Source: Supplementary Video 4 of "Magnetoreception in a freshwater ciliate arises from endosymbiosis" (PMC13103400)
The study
The authors use magnets to collect microorganisms that respond to magnetic fields from freshwater sediments in France, then study one kind of ciliated protist by microscopy and sequencing. Most of the work uses cells from the Dordogne River, which are about 27 µm long and 11 µm wide.

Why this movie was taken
It shows similar protists from another site, an unnamed spring at Ploemeur, Brittany. Live, wild, unstained cells were collected with a magnet and placed in a hanging drop, with the south pole of a magnet applied near the drop edge. The caption mentions no reversal of the magnet. Magnetic collection can also bring along magnetotactic bacteria. It is a single light-microscope view (the methods describe phase-contrast optics for hanging drops); colours are not fluorescent markers. The curved border at lower left appears to be the drop edge. No clock or scale bar is visible in the supplied frames, and the frame interval is not stated.

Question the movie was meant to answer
How do the protists from this spring move and distribute themselves near the drop edge with a magnet applied?

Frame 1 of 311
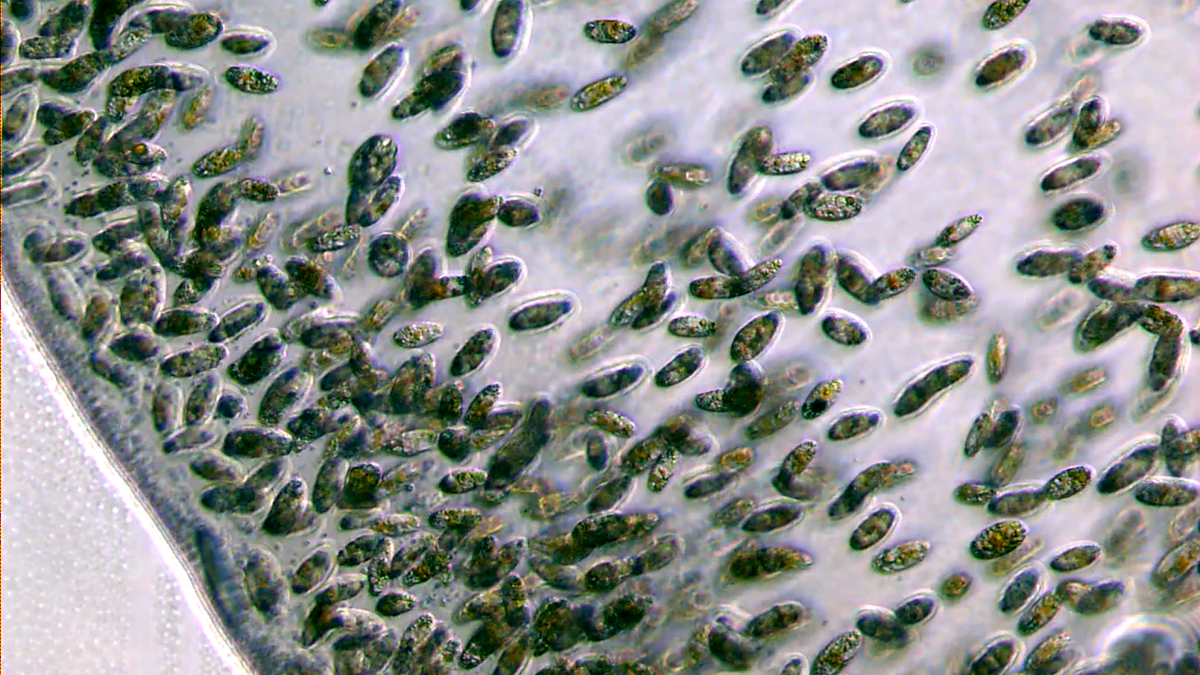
These are free-living, single-celled protists. If they resemble the study's Dordogne ciliate, each swims by beating rows of cilia, far too fine to resolve here, and carries something magnetic that lets a field turn the cell. Such a magnetic moment could come from crystals the cell makes, from magnetotactic bacteria it has eaten, or from bacterial symbionts; this view cannot tell which. In magnetotactic bacteria, the field only sets the heading and flagella provide the thrust. The experiment asks whether these cells likewise swim along the field and gather near the magnet, or are simply pulled there.

The population is already unevenly spread: cells crowd and overlap in a band along the drop edge and thin out toward the interior, where cells lie at several depths. The cells already share an axis: in the open water roughly seven in ten lie within 30 degrees of perpendicular to the edge, while in the crowd beside the border only about half do, probably because packed cells jostle one another. The cells are intact ovals packed with dark and refractile granules, probably food vacuoles and reserves, perhaps with mineral inclusions. A layer of much smaller, rounded particles lines the edge itself; the video's legend reports magnetotactic cocci there. One frame shows neither swimming nor direction, and attraction to oxygen at the air boundary or trapping there could also produce this crowding.

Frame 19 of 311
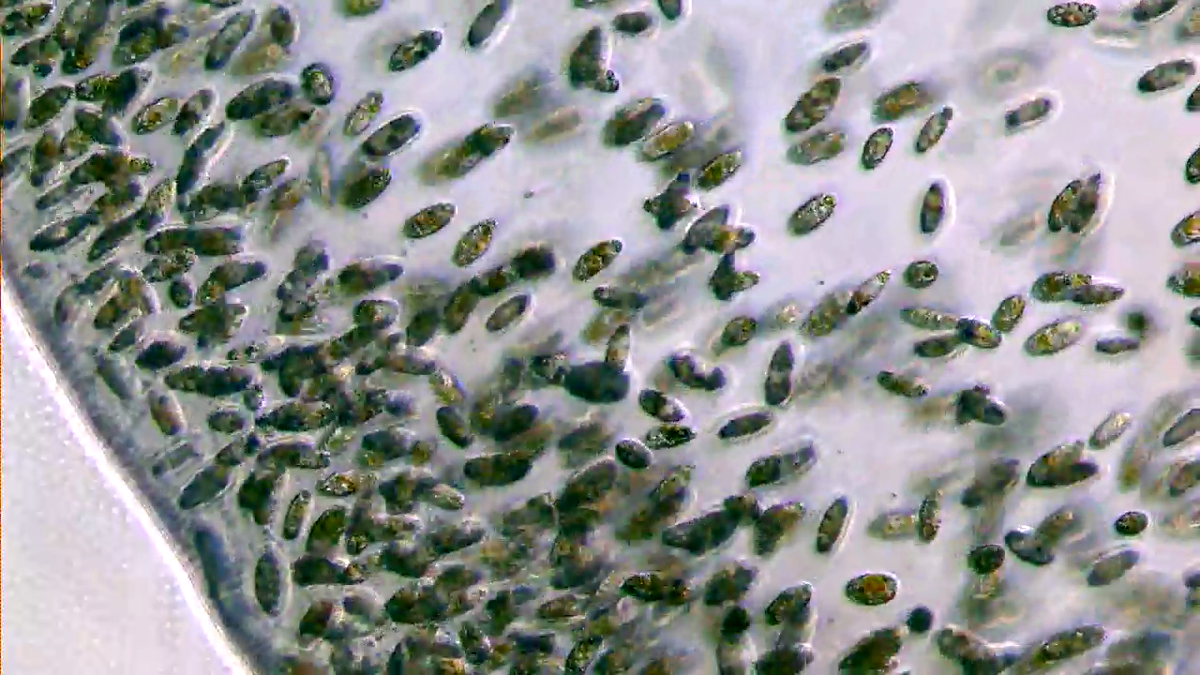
The protists are actively swimming, each on its own course. Over open drop behind the crowd, one cell that first looks dark and compact turns until its long axis points toward the drop edge, then advances about two body lengths along that axis. Meanwhile a neighbour travels the other way, into the interior, and blurs as it changes depth. A tiny particle among them hardly moves, so bulk flow cannot be carrying the cells, and a simple magnetic pull would not send them in opposite directions. Beating cilia probably supply the thrust.

Near the edge, the band stays dense while its members shuffle and overlap, so the crowd is probably a dynamic balance of arrivals, collisions and departures rather than a stuck mass. In the less crowded water, many cells lie roughly perpendicular to the edge, which fits magnetic steering, but others still lie across it. Oxygen-seeking or accumulation at the boundary therefore remains possible without a field reversal.

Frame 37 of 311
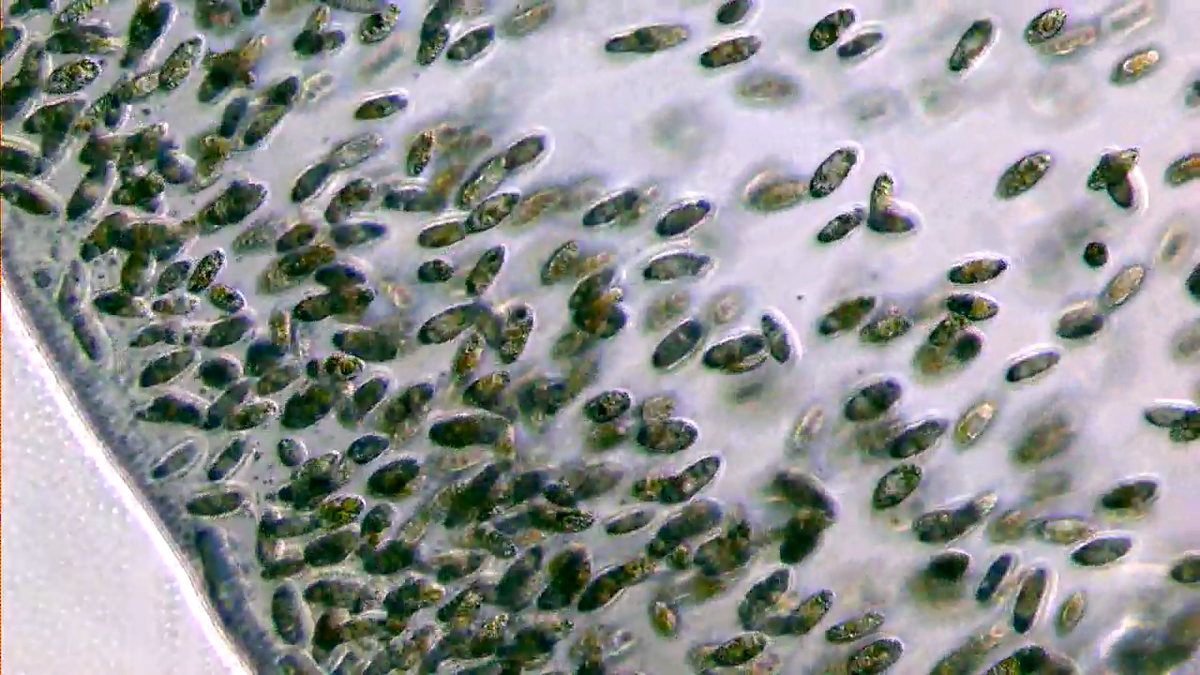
The protists keep swimming under their own power, and the field, if it guides them, does not force everyone toward the edge. The clearest case is an unusually large, dark, rounded cell that leaves the outer fringe of the crowd and heads steadily into the interior, covering several body lengths while most smaller cells move much less. It may be another protist, or a larger stage such as a well-fed cell; nothing here shows whether it is magnetic. A speck near its path shifts only slightly, so this is again propulsion rather than drift.

Among the smaller cells in the open water, many long axes now share a tilt roughly perpendicular to the edge, which fits a magnetic torque. But one narrow cell stays across that axis and creeps about a body length roughly parallel to the edge, so any torque is weak, variable between cells, or overridden by steering and collisions. The band remains crowded, with no clear net gain or loss, which still cannot separate magnetic guidance from oxygen-seeking.

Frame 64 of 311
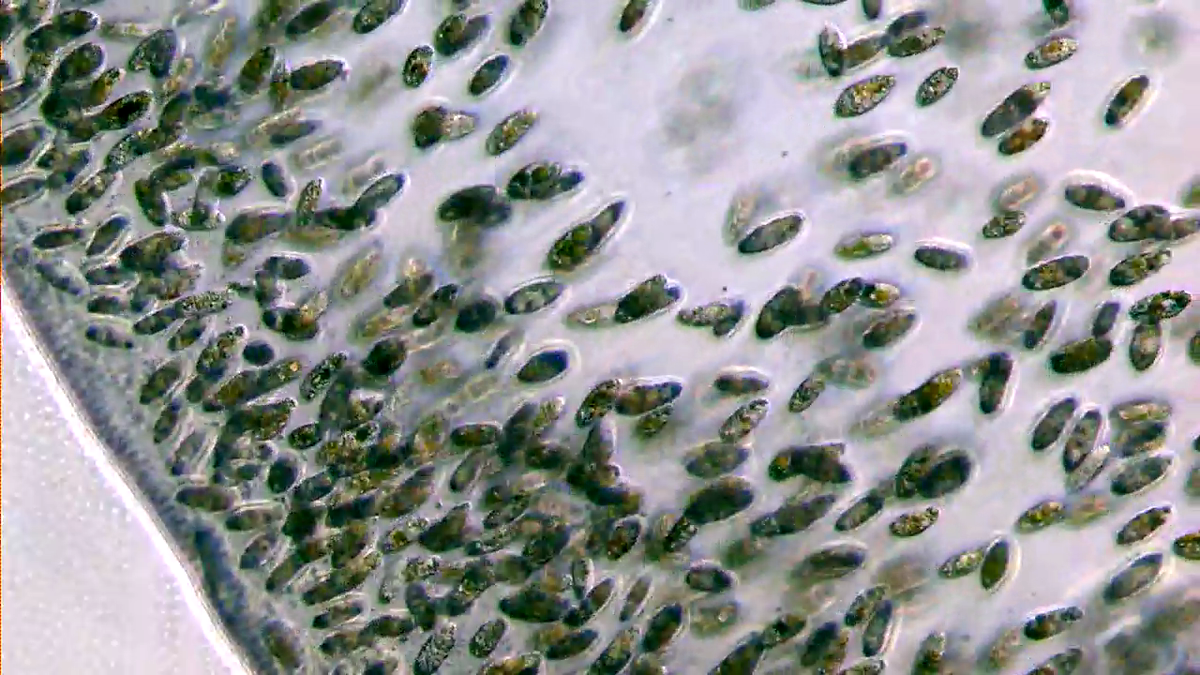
Traffic now runs both ways, with more of the protists in the open water heading inward than toward the drop edge, although the magnet is applied near that edge. A dark cell swims steadily inward along its long axis for about four body lengths. Against it, a coarsely granular cell and a few neighbours form a loose file, and the granular cell advances about two body lengths edgeward. Most neighbours share the same tilt, nearly perpendicular to the edge, although a few lie steeply across it. A field that sets the axis, with cilia supplying thrust either way along it, would fit this better than a pull toward the magnet.

A speck beside the file drifts about one body length on a different course, while another farther into the interior barely moves. Local flow, probably stirred by the swimmers, therefore adds to cell motion, a qualification to my earlier dismissal of drift, but no uniform current carries the population.

Cells that meet at sharp angles soon rearrange, favouring collisions or overlap in depth over stable pairing. The deep interior fills slightly while the band stays dense, as expected if some cells are swimming out from the crowd, though cells may also enter from outside the view or change depth. Avoidance of oxygen or of crowding could drive these inward runs.

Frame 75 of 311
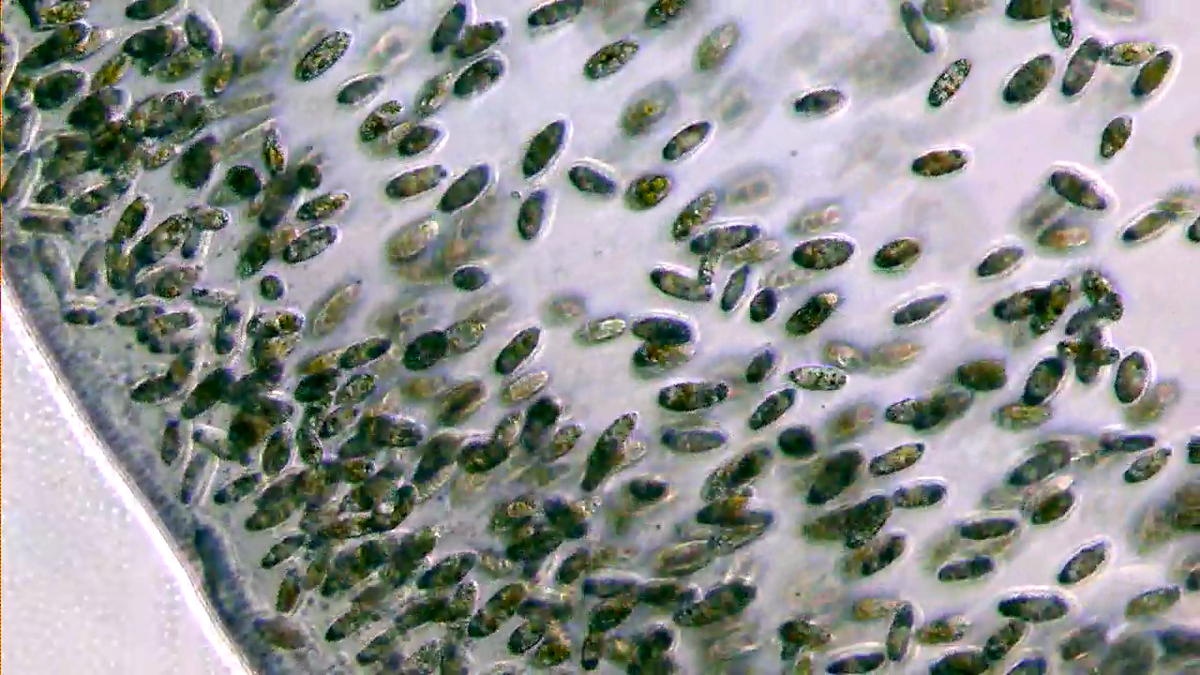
Protists now leave the crowd as readily as they approach it, so any magnetic steering is not producing one-way migration to the edge. Well behind the band, a dark, smooth cell first seen overlapping another separates and swims inward along its long axis for about two body lengths, and several neighbours follow similar inward courses while others slip edgeward between them. A speck in the open water barely shifts, so ciliary propulsion, rather than bulk flow, best explains this two-way traffic.

The open patch behind the band has gained cells, at least partly from the crowd side, yet the band remains dense. Opposite travel along a shared tilt could mean that the field sets an axis more than a direction, that magnetic polarity differs between cells, or that crowding or oxygen cues override it.

Farther inside, a coarsely granular cell turns almost in place as one inward swimmer joins its overlapping neighbours, forming a knot. Collision, sticking or stacking in depth could explain it; mating or magnetic attraction is not established.

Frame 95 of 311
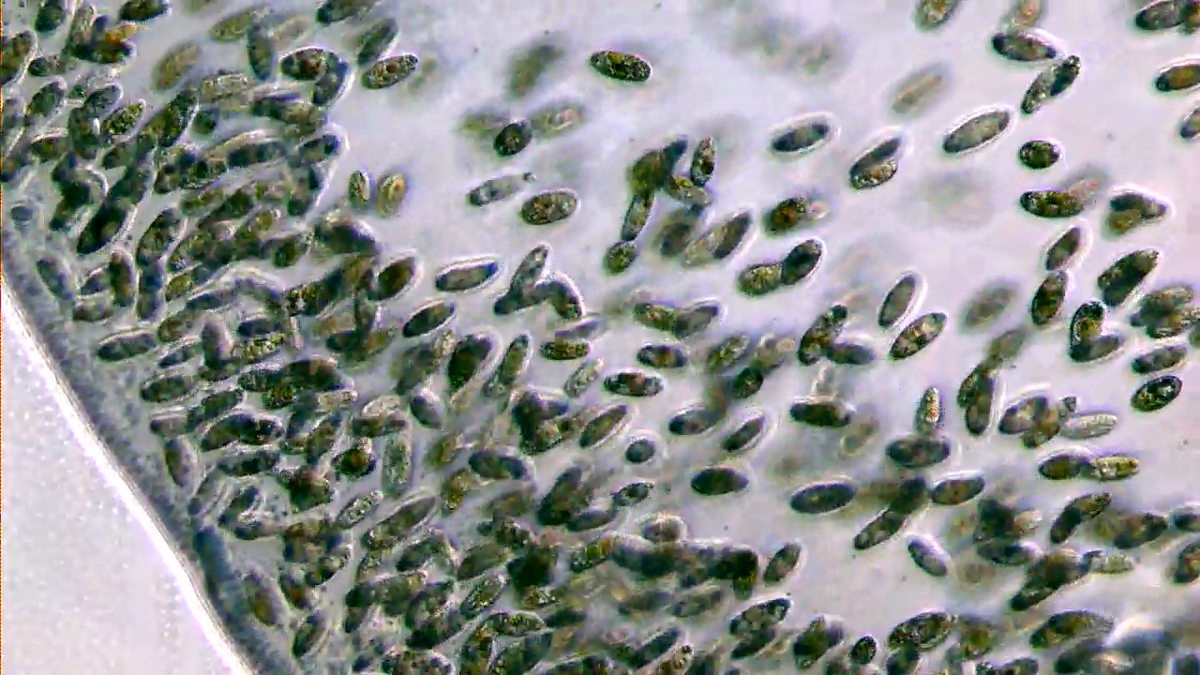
The balance of traffic now seems to tip toward the drop edge. The upstream part of the band, on the side where the open water has thinned, fills its gaps and develops a sharper inner border, while cells still swim singly elsewhere. Many packed cells there lie side by side, roughly perpendicular to the edge. That fits a magnetic torque setting the heading while cilia push cells up against those ahead, but crowding can align elongated bodies too, and oxygen-seeking could draw them in. Cells changing depth or entering from outside the view could also alter these local numbers.

The interior knot loosens: its overlapping members turn past one another, and several become separately visible. This weakens my earlier suggestion of sticking or mating and favours brief collision or stacking. Meanwhile, nearer the thinning open water, two dark cells meet and others gather around them at different angles. If magnetic attraction contributes, it is evidently not enough to hold the first knot together; chance encounters between swimmers remain the simpler explanation.

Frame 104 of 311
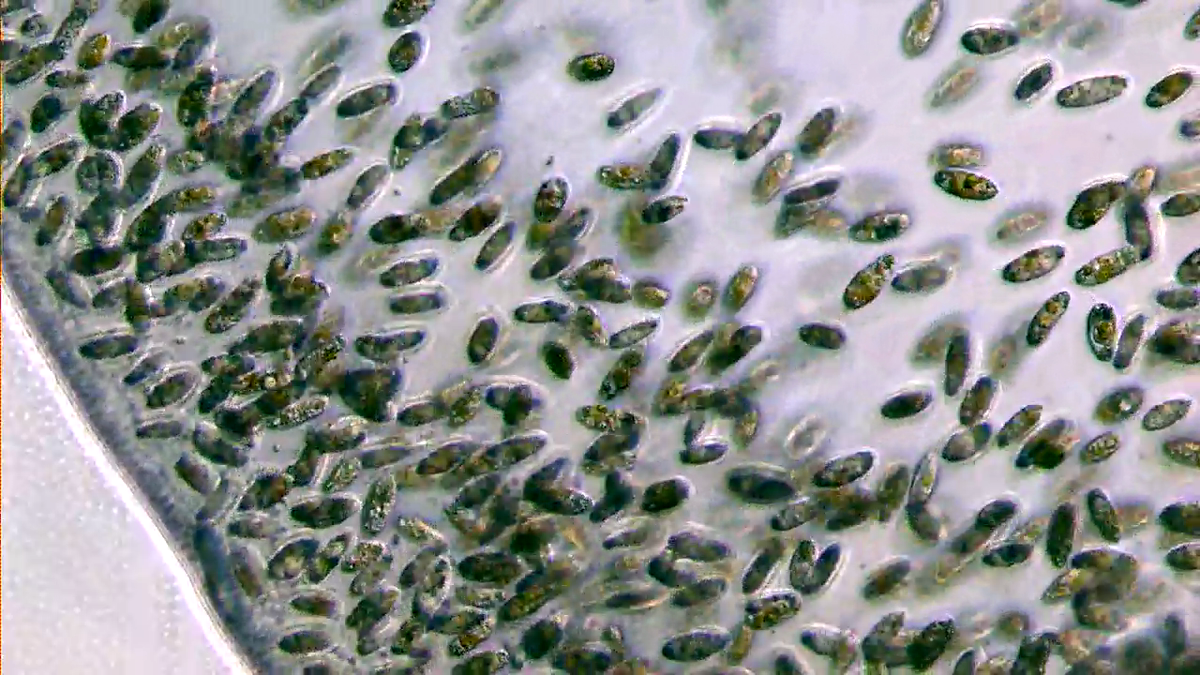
The protists now spread back from the crowd, so the sharp inner border I took as traffic tipping toward the drop edge was short-lived. Cells swim out of that part of the band into the open water behind it. The border frays into separate, loosely aligned swimmers, while the band nearest the edge stays populated.

Overlapping pairs show that cells can split in opposite directions. In one, a dark, granular cell heads inward along its long axis for over a body length while its partner slips edgeward. In another, the coarsely granular member of a V-shaped pair pulls inward, leaving a smaller cell that edges the other way. A speck in the open water barely moves meanwhile, again favouring ciliary propulsion over flow.

The old knot also keeps dispersing, which supports brief encounters over adhesion. Opposite headings along a shared tilt fit a field that orients cells without dictating direction, but oxygen cues, crowding or mixed magnetic polarity remain possible.

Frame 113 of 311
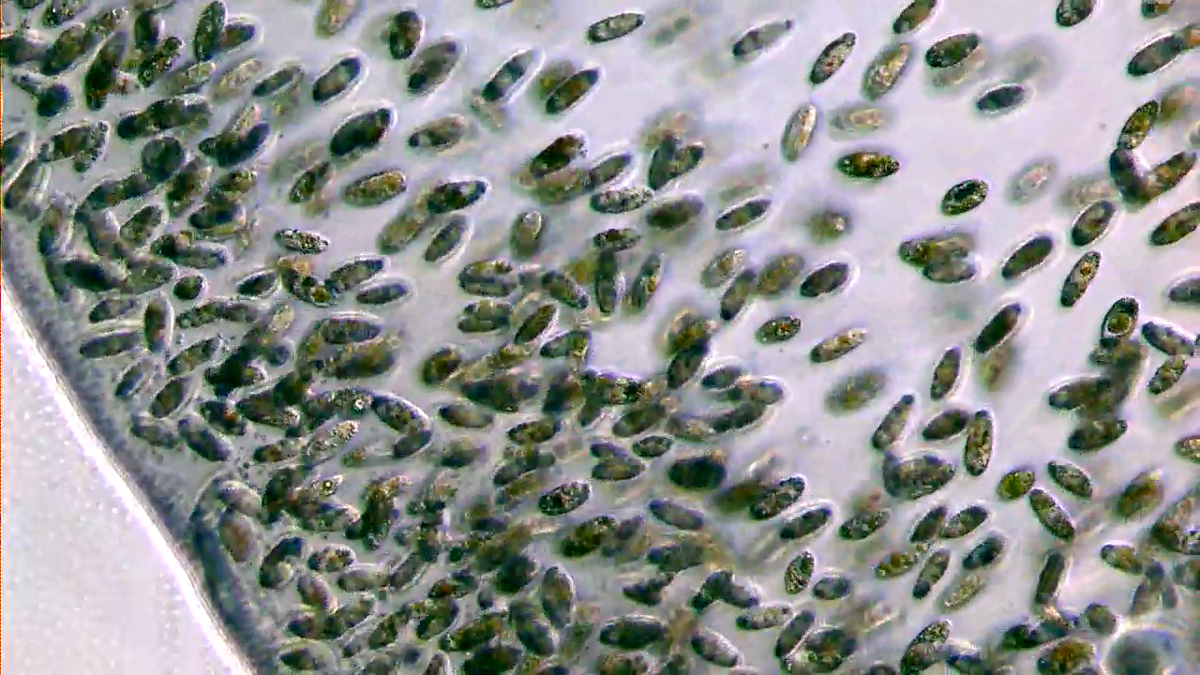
The protists continue to swim out of the crowd in part, while others travel the opposite way, and the shared tilt roughly perpendicular to the drop edge holds without growing tighter: about two thirds of the separate open-water cells lie within 30 degrees of perpendicular, slightly fewer than before. In the open water, a dark cell that starts at a steep angle turns into that tilt while advancing about two body lengths inward. A second dark cell travels a similar distance behind it, and a narrower one follows in a loose file. Neighbours shift inward much less, and another dark cell lying across the shared tilt moves partly edgeward, so flow may contribute but cannot explain these different courses.

Turning into the common axis while swimming fits a magnetic torque on a self-propelled cell, though heading away from the edge shows that arrival there is not final. Cells might also retreat from crowding, or from oxygen levels they do not favour, as many microaerophilic swimmers do.

The upstream crowd loosens further, yet the edge band remains populated. Nearby, a granular cell swings round to overlap its neighbour, so encounters continue to form as well as break.

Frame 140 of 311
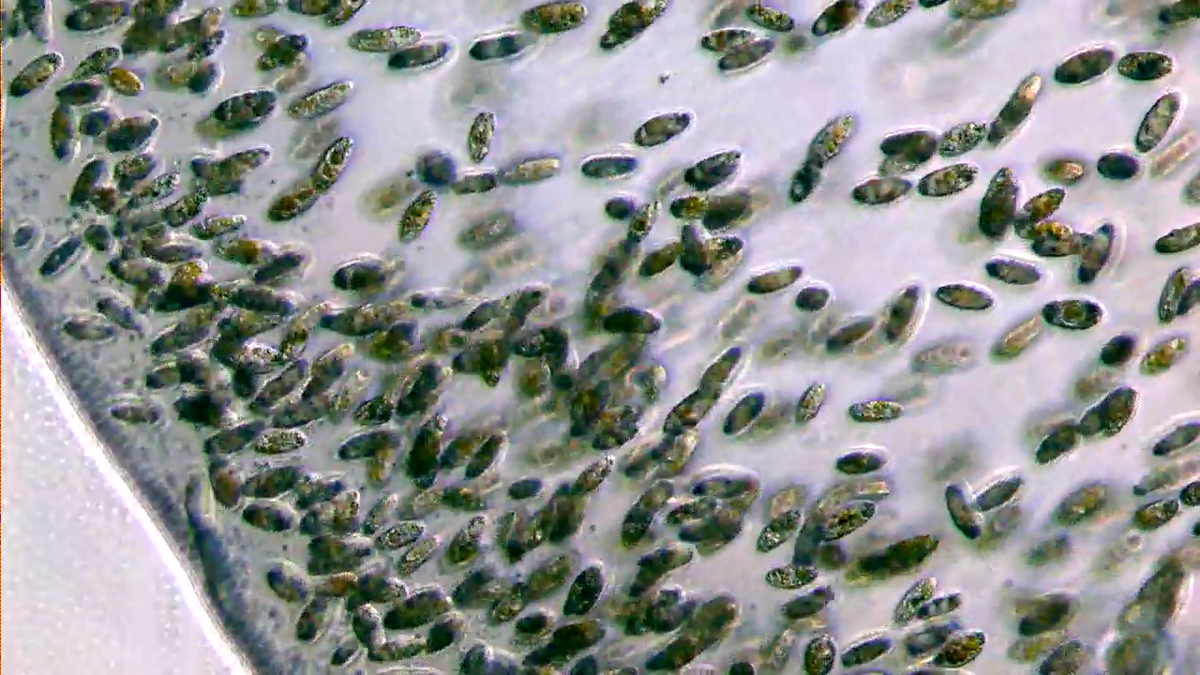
The protists now withdraw from part of the drop edge itself. Beside the upstream stretch, where cells were packed almost to the border, the crowd gradually draws away: cells cover about half of the strip at first and less than a fifth by the end, leaving a few cells among small round particles, probably the magnetotactic cocci reported in the legend. Overlapping cells remain dense farther into the drop. This weakens my earlier idea that cells are trapped at the boundary, and shows that any magnetic pull is too weak to hold them there. Cells may be avoiding high oxygen near the air, as microaerophilic swimmers do, but movement along the edge or in depth could also thin this strip.

In the interior, the common axis persists across the population, though individuals still leave it. A cell with a ring-like inclusion swings from a steep angle to lie well across the shared tilt, advancing only about a body length. A dark cell swims inward, slows and all but stops among overlapping neighbours, so an inward run can end without reaching anything visible. Others converge there into a new knot, so collisions and the cells' own steering probably compete with any magnetic torque in single cells without erasing the shared axis.

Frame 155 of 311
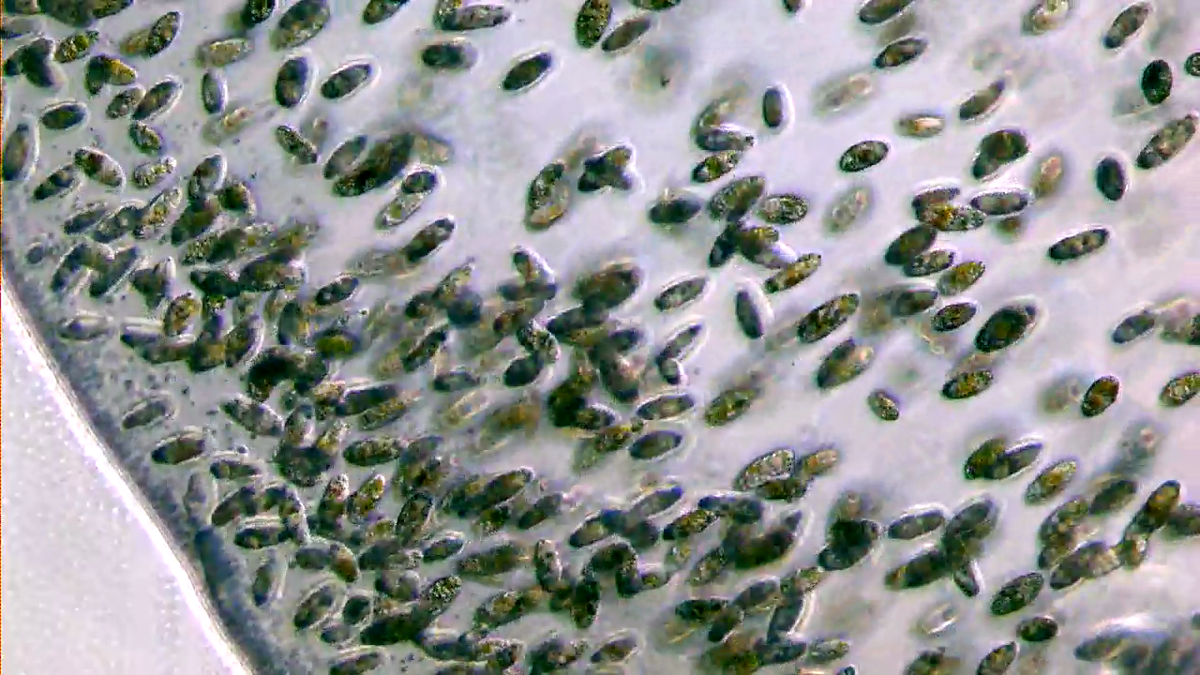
Edgeward swimmers now outnumber inward ones in the open water, although both keep to the shared tilt. The dark cell whose inward run had just stalled drifts and then swims back toward the edge by about a body length, apparently without turning its body end for end. Overlap with granular neighbours makes its identity likely rather than certain, but such a reversal would let one cell travel both ways along a single axis. A minority still head in: a coarsely granular cell leaves the crowd side and swims inward for about two body lengths, following a dark cell on a similar course. A speck in the open water stays almost fixed, so ciliary thrust again explains this better than flow.

Nearby, a dark cell that first looks compact, probably seen partly end-on, turns to lie nearly parallel to the edge and slowly approaches a knot, while another with a similar orientation leaves that knot. A small granular cell turns almost in place, meeting a paler cell in a V before that partner separates and heads inward. Contact may contribute, but the turning began beforehand, so the cell's own steering or a weak or oblique magnetic moment is also possible.

The strip by the edge stays sparse and a few cells there barely move, so withdrawal has not become a wholesale retreat.

